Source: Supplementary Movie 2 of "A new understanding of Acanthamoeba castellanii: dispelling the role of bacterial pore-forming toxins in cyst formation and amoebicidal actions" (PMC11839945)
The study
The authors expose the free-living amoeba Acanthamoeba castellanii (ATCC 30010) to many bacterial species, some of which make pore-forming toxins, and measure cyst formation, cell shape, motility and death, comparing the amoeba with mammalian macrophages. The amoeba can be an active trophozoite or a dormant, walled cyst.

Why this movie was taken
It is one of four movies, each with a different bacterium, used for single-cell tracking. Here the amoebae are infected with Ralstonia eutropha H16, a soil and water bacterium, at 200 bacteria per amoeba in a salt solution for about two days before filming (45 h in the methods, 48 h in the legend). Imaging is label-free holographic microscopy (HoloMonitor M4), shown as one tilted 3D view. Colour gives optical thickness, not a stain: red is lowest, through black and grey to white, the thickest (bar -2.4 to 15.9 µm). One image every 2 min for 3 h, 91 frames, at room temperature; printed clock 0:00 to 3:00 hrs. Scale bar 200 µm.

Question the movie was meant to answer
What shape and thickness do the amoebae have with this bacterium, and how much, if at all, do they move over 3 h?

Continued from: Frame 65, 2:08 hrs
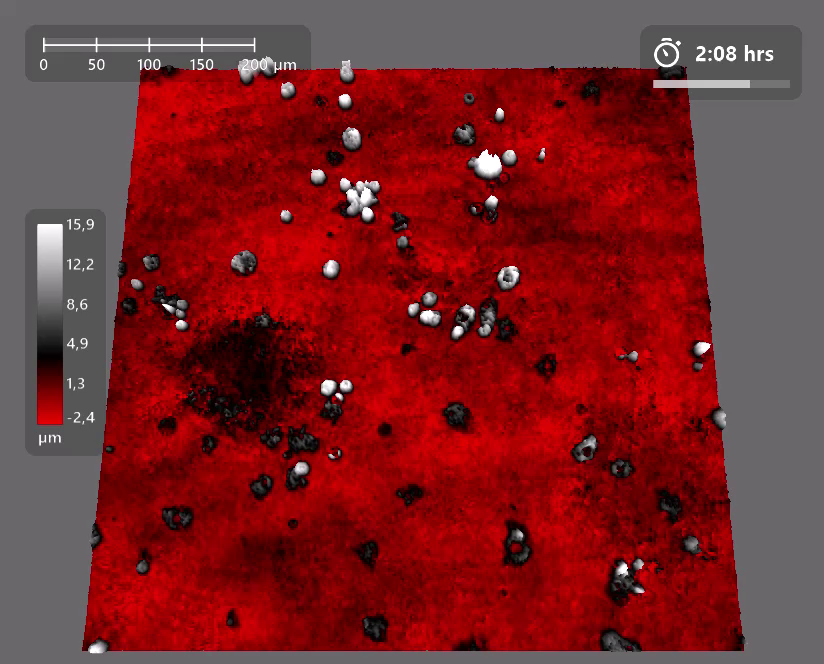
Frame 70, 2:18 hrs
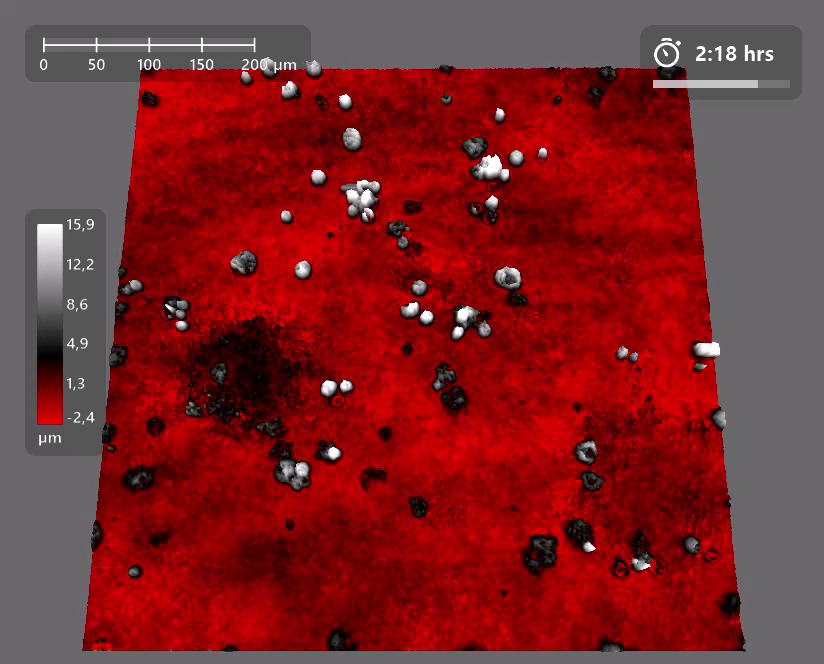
The trophozoites keep crawling, slipping past one another or around compact cells, and one such passage coincides with a compact cell starting to move. In the central cluster, a round cell that had kept its place to within about 5 µm for over two hours is displaced at 2:12 as a thin amoeba squeezes past its neighbours, and has gone about 15 µm by 2:18. The amoeba probably loosened it, although the cell could have begun to creep; either way, long stillness does not by itself prove firm anchorage. Beside it, amoebae press into one thick mass by 2:12, then one pulls out at 2:14 and by 2:18 touches a nearly stationary trophozoite, so the merging was contact, not fusion. In the near half, two thin amoebae come within a cell's width at 2:12 and pass; one covers about 70 µm. Toward the right, another slides around a stationary ring-like cell, probably by shifting adhesion along its edge. An amoeba also crosses the granular patch, again showing that the patch is not its cytoplasm.

The round cell that left the central cluster earlier travels about 30 µm more, while the large ring-like trophozoite drifts some 20 µm.

The amoeba against the tight trio departs, and the trio stays put; its front member turns into a ring only at 2:18, likely a phase error. The fragmented lone cell is solid again at 2:16–2:18, further evidence against lysis.

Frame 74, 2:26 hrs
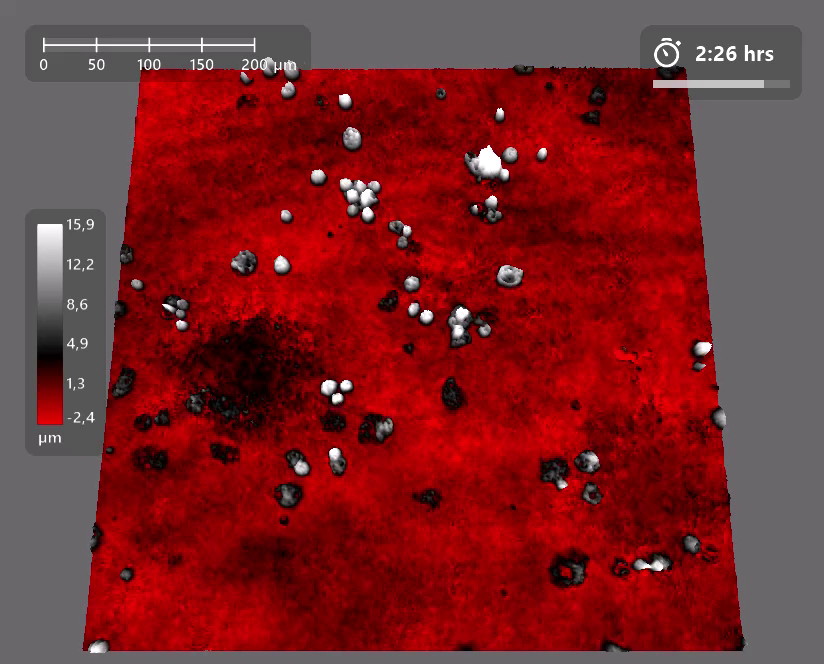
The trophozoites keep crawling, and contact still ends in release. Two that were touching in mid-field separate by 2:20; one stays while the other crawls roughly 80 µm toward the near left, about 10 µm/min and slightly above the usual pace. By 2:26 it meets another amoeba over a small, low stationary body, which can no longer be distinguished. Overlap explains this as well as engulfment would.

At near left, a thick mass resolves into separate amoebae, and one crawls against the lone compact cell another has just left. In the central cluster, a compact body resolves into a rounder cell and a thin trophozoite crawling away, so contact probably exaggerated its thickness. Toward the right, a trophozoite travels at least 60 µm with a thick body trailing throughout, again favouring towing.

The trio stays put while its front member flips between solid and ring-like, confirming phase error. Two small compact cells at right vanish only at 2:26, too abruptly to call lysis.

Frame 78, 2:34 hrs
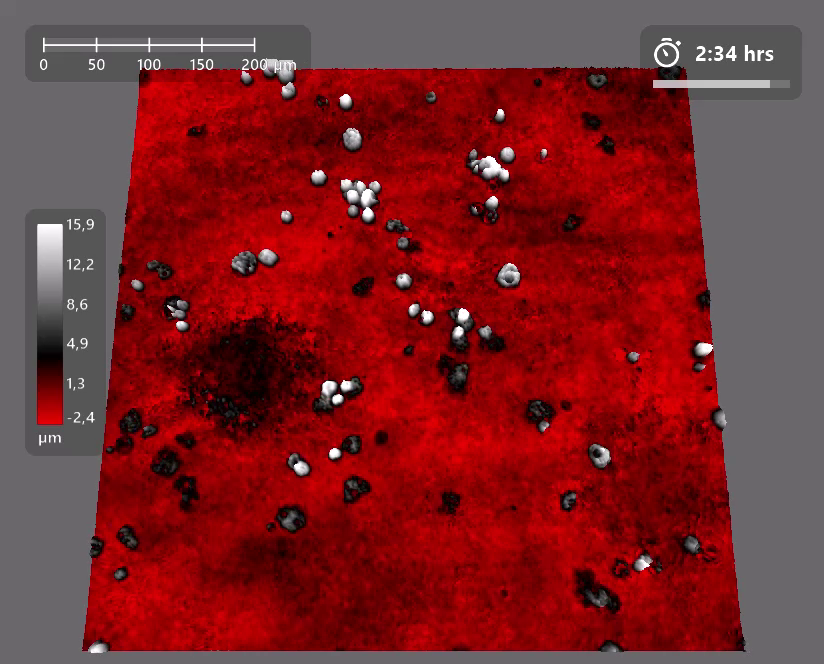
The trophozoites remain fully motile, and several now regroup around compact neighbours without taking them up. The two that met over the small, low body part by 2:28. One crawls back to the tight trio, reaching a side member by 2:34 while another amoeba slides around the front; the trio holds its place. The low body reappears within a few micrometres of its earlier place, so it was not engulfed. The other amoeba joins one leaving the lone compact cell, and their single mass at 2:30 splits by 2:32, again contact rather than fusion.

Toward the right, the towing trophozoite crawls at least 55 µm with its thick body still trailing. The large ring-like one drifts about 35 µm and elongates, its low centre opening out, further evidence that this is no fixed vacuole. Farther back, the same round cell that crossed and left the central cluster moves roughly 15–20 µm into contact with a flat neighbour. The compact cell that came loose from the cluster at 2:12 also shifts about 10 µm, so at least two round cells are now mobile.

The two vanished compact cells return by 2:28, excluding lysis.

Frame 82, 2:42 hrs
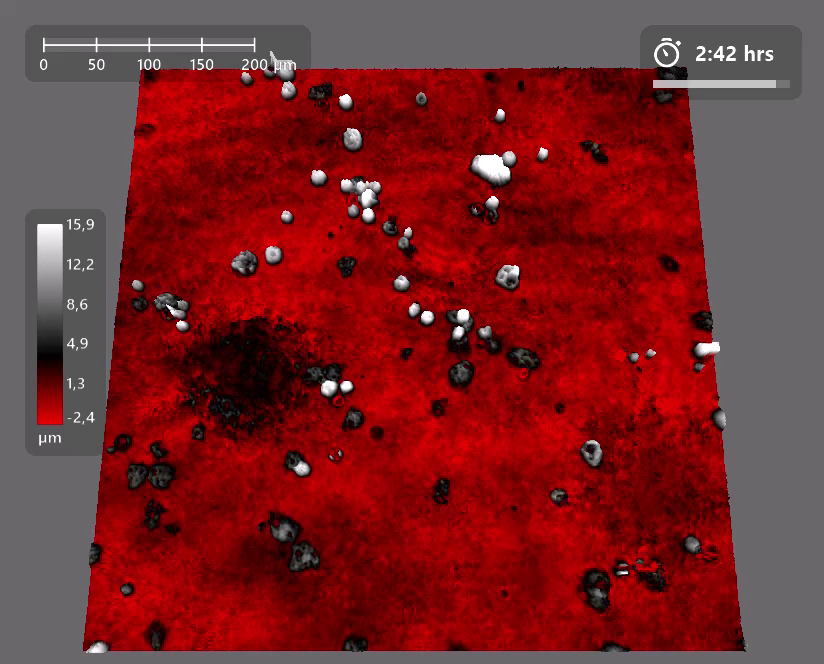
The trophozoites are as motile as before, with contact still steering them and no engulfment resolved. In the near half, one crawls steadily about 80 µm, roughly 10 µm/min, until its edge meets a larger, slower trophozoite at 2:42. Both outlines remain distinct, so this is an encounter rather than fusion.

At the tight trio, the two amoebae gripping its sides work around to its rear flank from 2:38 and lie there side by side by 2:42, probably shifting adhesions along the anchored cells. The trio does not move. Its front member drops to a low ring and the lone compact cell nearby fragments, both only at 2:42; similar losses have reversed before, so phase error is likelier than lysis.

At far left, another amoeba presses into a compact group. The towing trophozoite crawls some 60 µm or more; its trailing body becomes a faint ring, so its cargo is now harder to confirm. The far-side clump swells, fragments and swells again within minutes, too fast for real growth.

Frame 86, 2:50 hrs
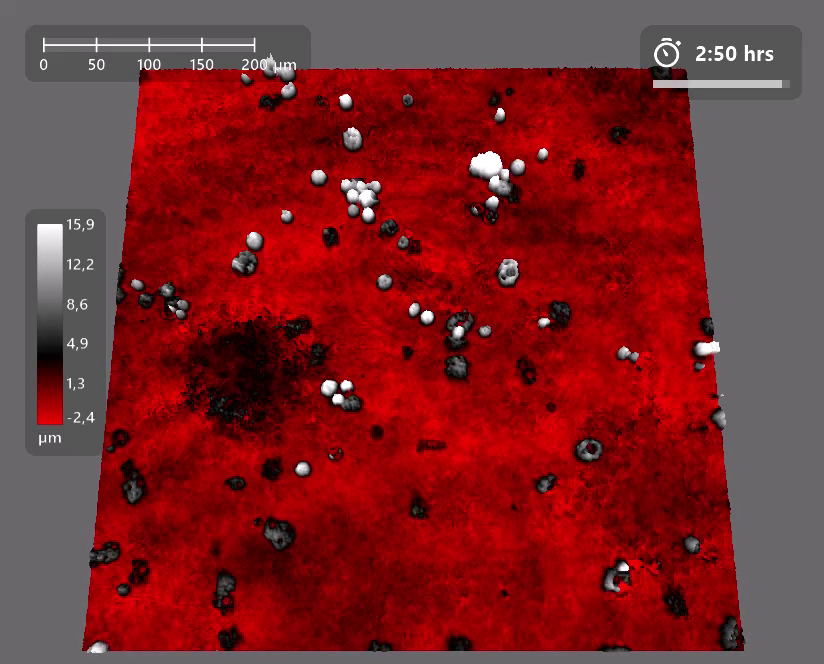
The trophozoites remain fully motile, and their contacts again end in release. In the near half, the two that had just met are apart by 2:44. One stays nearly in place while the other elongates and crawls about 70–80 µm (roughly 10 µm/min), so they did not fuse. At near left, two adjoining flat amoebae also part, one covering about 75 µm. A trophozoite against a lone, smooth compact cell detaches between 2:46 and 2:50, leaving it unmoved and not engulfed.

The tight trio keeps its place while its visitors change. The pair at its rear flank crawls off along the edge of the granular patch, and another amoeba reaches the front member by 2:48. That member returns at 2:44, breaks up at 2:46 and is whole again by 2:48. The fragmented compact cell is also briefly solid, so neither had lysed at 2:42.

Left of the central cluster, the long-travelling round cell works some 20–25 µm around its flat neighbour, and the cell that came loose from the cluster moves about 15 µm farther out. Both head broadly the same way, so slow creeping and gentle drift of loosely attached cells both still fit.

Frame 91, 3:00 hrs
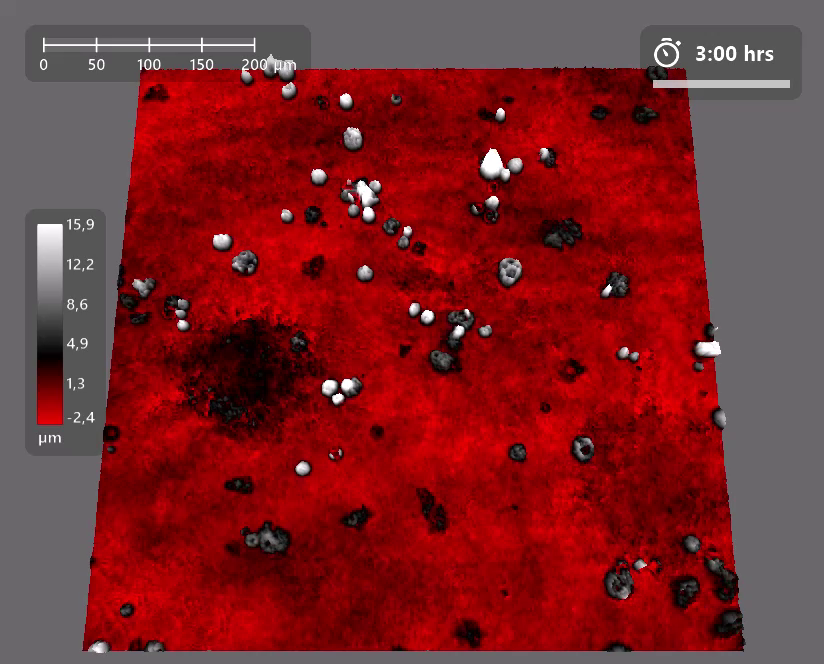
The trophozoites are still fully motile at the end of filming, and a few crawl faster than most. In the near half, one travels steadily about 150 µm in 10 min (roughly 15 µm/min, approximate in this tilted view). A smaller one crawls some 50–60 µm to the large, slow trophozoite and presses against it from 2:58; whether they fuse or part is not shown. The towing trophozoite covers about 60 µm with its thick body still at the rear, so the faint ring seen earlier was not loss of cargo.

Two round cells keep moving slowly: one leaves its flat neighbour by about 30 µm, having travelled over 300 µm net since 0:00, and the one that left the central cluster after 2:10 goes another 20 µm. Rounded trophozoites creeping or loose cells drifting would both fit. The trio holds place while its visitor slides onto a side member. The fragmented compact cell is whole only at 2:58.

Over 3 h, actively crawling trophozoites persist beside compact, still cells, many of them probably cysts, with no confirmed lysis, engulfment or encystment. *Ralstonia* has not arrested this population, but without an uninfected control its effect on speed or cyst formation cannot be judged.

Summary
*Acanthamoeba* trophozoites crawl by actin-driven protrusion and adhesion; starvation or stress can instead lead to rounding and a walled cyst. After about two days with *Ralstonia*, flat trophozoites and compact, smooth cells coexist at 0:00. Flat trophozoites crawl throughout. Their sustained runs mostly average about 4–8 µm/min over 10 min (median about 5.5), with a few near 10 and one near 15 µm/min between 2:50 and 3:00. They change outline as they go. One draws up by 0:42 and has thinned again by 1:00, so loss of spreading is reversible.

Trophozoites press on each other and on compact cells, then usually separate or slide past, probably by shifting adhesions. Separation follows contact by 1:16, 2:14 and 2:44, for example, without evidence of fusion. A tight trio of compact cells stays put for all 3 h despite repeated visitors and is probably anchored, perhaps encysted. A minority of round cells travel slowly instead, one more than 300 µm net, and one starts only after 2:10. Apparent disappearances at 1:14, 1:58 and 2:26 reversed, and one lone compact cell switches between solid and ring-like about 30 times without moving, so these are phase errors, not lysis. No encystment, engulfment or division is confirmed.

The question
The movie answers this partly. Movement is clear: flat amoebae crawl tens of micrometres within minutes, some compact cells shift at roughly 2 µm/min, and most compact cells stay within a few micrometres of their place for 3 h. Shape is fairly clear: flat cells are irregular, elongated or ring-like, up to about 35 µm wide, and compact cells are round, about 10–16 µm across. Thickness is less certain: flat cells mostly read 4–9 µm and compact ones often near the top of the scale, but phase errors distort single frames (1:14, 1:28, 2:42). Distances are approximate in the tilted view. Cysts are not proven. The faster flat cells here move at speeds within the range of those in the paper's three other infected movies, but without an uninfected control any effect of *Ralstonia* on motility cannot be judged.

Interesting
First, some thick, smooth round cells travel at about 2–2.5 µm/min while neighbours stay still: one crosses much of the field over the whole 3 h, and another leaves the central cluster after more than two hours of stillness, just as an amoeba squeezes past (2:10–3:00). They and several small low bodies mostly head the same way, whereas trophozoites show little directional preference. They may be rounded trophozoites creeping, or cysts, which are themselves described as non-mobile (PMC11945136), rolled by a weak drift. I am sure of the movement, not of its cause. Inert beads of cyst size in the same well, with a cellulose wall stain, would test this.

Second, a trophozoite keeps a thick body at its rear through turns until it leaves the field (0:12–1:16), and one does so again late (2:18–3:00). Towing on a sticky uroid could disperse cysts or debris. I am moderately confident of towing, but not that the cargo is a cyst. Wall staining with high-resolution imaging would identify it.

Third, trophozoites keep company with the still trio and slide along its edge (0:00–2:08, 2:28–3:00). This could be chance, adhesion or attraction. Contact is clear, attraction is a guess. Comparing visit rates and dwell times with simulated random tracks and inert beads would separate these.

